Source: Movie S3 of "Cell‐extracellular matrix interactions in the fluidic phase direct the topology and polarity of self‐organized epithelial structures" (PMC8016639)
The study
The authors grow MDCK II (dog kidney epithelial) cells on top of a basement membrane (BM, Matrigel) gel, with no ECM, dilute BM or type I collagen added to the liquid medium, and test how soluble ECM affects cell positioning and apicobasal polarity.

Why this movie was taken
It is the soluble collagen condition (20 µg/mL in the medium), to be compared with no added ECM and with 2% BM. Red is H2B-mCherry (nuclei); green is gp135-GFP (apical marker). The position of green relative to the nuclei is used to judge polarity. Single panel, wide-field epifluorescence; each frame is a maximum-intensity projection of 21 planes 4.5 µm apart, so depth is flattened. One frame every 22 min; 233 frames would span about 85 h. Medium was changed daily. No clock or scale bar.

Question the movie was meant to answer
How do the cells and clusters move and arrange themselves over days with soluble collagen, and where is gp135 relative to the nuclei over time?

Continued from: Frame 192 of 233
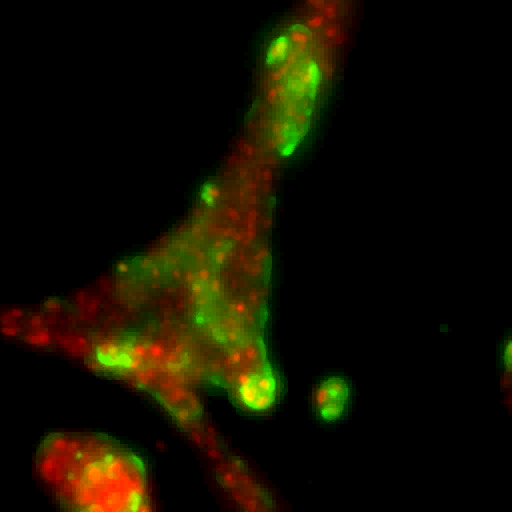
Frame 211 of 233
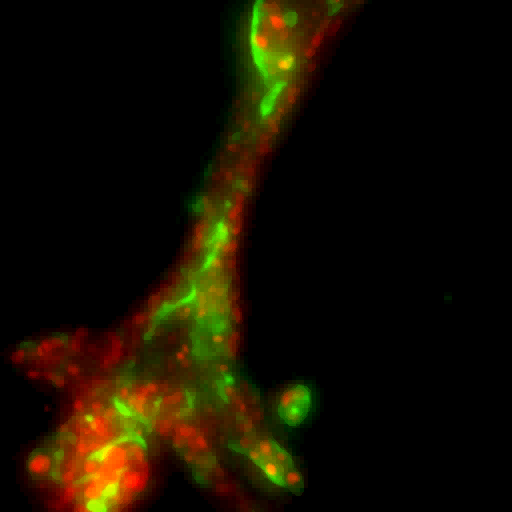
The mass is being reorganised along its length, and its polarity is probably changing. The upper neck lengthens and narrows as the gp135-rich cap moves away. gp135 along the mass's right free edge falls from about two-thirds to about a quarter of the interior level over the first 4 to 4.5 h, while edge nuclei become more prominent. From about 3 h the broad gp135 sheet over the middle sharpens into a branching central strand, with nuclei along both outer sides by the end. This favours apical membrane turning inward. Soluble collagen could act by giving integrins a matrix cue on the free surface. Free margins folding over the gp135-bearing surface would look the same: in MDCK sheets overlaid with collagen gel, the margins fold inward and keep their gp135 surface inside (PMC4149355). A gp135-lined crest seen from above is also possible, and no open lumen is resolved.

The left arm loses its strand and withdraws as a blunt end from about 4 h, so that link was temporary. The fused lower cluster docks at the base between about 4.5 and 5.5 h, trapping gp135-lined edges at the junction. The compact corner stretches into a new arm early on, with spaced nuclei and gp135 along its flank, probably by traction on the gel. The isolated pair moves toward it, still gp135-rimmed.

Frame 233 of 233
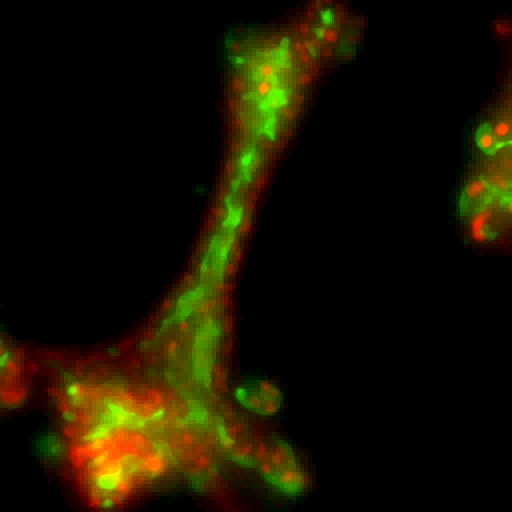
The mass is inverting its polarity over about 8 h, which strengthens my earlier inward-turning reading. In the upper cap, most gp135 leaves the outer flank within about 1.5 h, shifting inward as one continuous line while nuclei come to lie outside it. It joins a central strand that is nearly continuous along the neck by about 4 h. By the end gp135 is four to five times stronger along the neck's midline than toward its sides, and H2B-mCherry is slightly stronger on both sides than in the middle. The docked lower cluster's separate gp135 bands also converge into a branching internal patch.

Integrin signalling followed by apical endocytosis and inward redelivery could drive this, but a line that moves intact also fits cells folding or crawling over it. Collagen need not be the trigger: gp135 also becomes central in the paper's movie that is probably the no-added-ECM condition. A crest seen from above is now less likely, though no open lumen is resolved.

The upper end is pulled back toward the body, so the neck's lengthening was temporary, while the left arm draws out again into a thin strand. A small gp135-bright body separates from the lower cluster and blurs, probably a shed cell. The isolated group, now with about three nuclei, stretches to the lower arm, then rounds up again beside it. It keeps partial rim gp135, as do clusters arriving from the right, so inversion is not universal.

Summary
MDCK cells adhere to one another, pull on matrix and place gp135-bearing apical membrane according to where they sense contact. At the start they were mostly single cells and small groups of mixed polarity. Over the first day, clusters touched, compacted and often turned as units, and several gained partial gp135 rims or caps facing the medium. Neighbouring clusters formed a chain by about 24 h. From about 38 h more groups docked, and at about 46 h gp135-lined edges were buried as a bright seam, which broke up at once and was lost as a line within about 4 h. Divisions probably added cells.

From about 52 to 60 h, the mass became a star with long arms, probably through actomyosin traction on the gel. Its arms lengthened, withdrew and reattached while it travelled. From about 69 to 70 h, gp135 weakened along a free edge, and it then gathered centrally. By 85 h, a nearly continuous gp135 strand ran along the neck between rows of nuclei. This suggests polarity inversion, though some small groups kept partial rims.

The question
The movie answers the movement question clearly and the polarity question partly. Dispersed groups aggregate (frames 1 to 66), consolidate (124) and become a branched, elongated mass (166 to 233). In clusters and along the mass's edges, gp135 is often outside the nuclei (66, 124, 166). Late in the large mass it lies mainly between rows of nuclei (233), favouring inward-facing apical membrane. Flattened depth cannot exclude gp135 on top, and no open lumen is resolved; display contrast is rescaled in each frame, so only where gp135 lies can be compared over time, not how much there is.

The long arms match the paper's legend for collagen, polarized tubule development. In the sibling movie that is probably 2% BM, clusters become large round lobules with gp135 both on the outside and internally. In the one that is probably no added ECM, they become round cysts and one pear-shaped mass, and gp135 is already central in some small clusters by about 55 to 62 h. Branched elongation is therefore what sets this movie apart. Inward gp135 is not, so it need not depend on soluble collagen. Each condition is a single field.

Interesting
1. Small groups may be delayed in inverting here: a neighbouring group keeps a partial rim to 85 h, while clusters of similar size in the probable no-ECM movie have central gp135 by about 62 h. Size alone therefore does not explain it; soluble collagen, contact with the gel or clone differences might. Confidence is low to moderate. Confocal imaging of size-matched clusters with and without collagen, with laminin staining and β1-integrin blockade, would test this.

2. Docked clusters may clear trapped apical membrane: the seam formed around 46 h is lost within about 4 h. Confidence is moderate, because cell rearrangement could also disperse it. Photoconvertible gp135 and Rab11 imaging, with dynamin inhibition, would distinguish endocytosis from displacement.

3. The tubule-like axis may form by folding rather than by trafficking alone: a broad gp135 sheet narrows into a strand between marginal nuclei, and the cap's gp135 line moves inward intact, as when MDCK sheet margins fold under a collagen overlay (PMC4149355). Confidence that the strand appears is high; confidence in folding, or in tension as its cause, is low. Laser cutting an arm or inhibiting myosin before the strand forms, with confocal sections and photoconverted surface gp135, would test this and reveal any lumen.

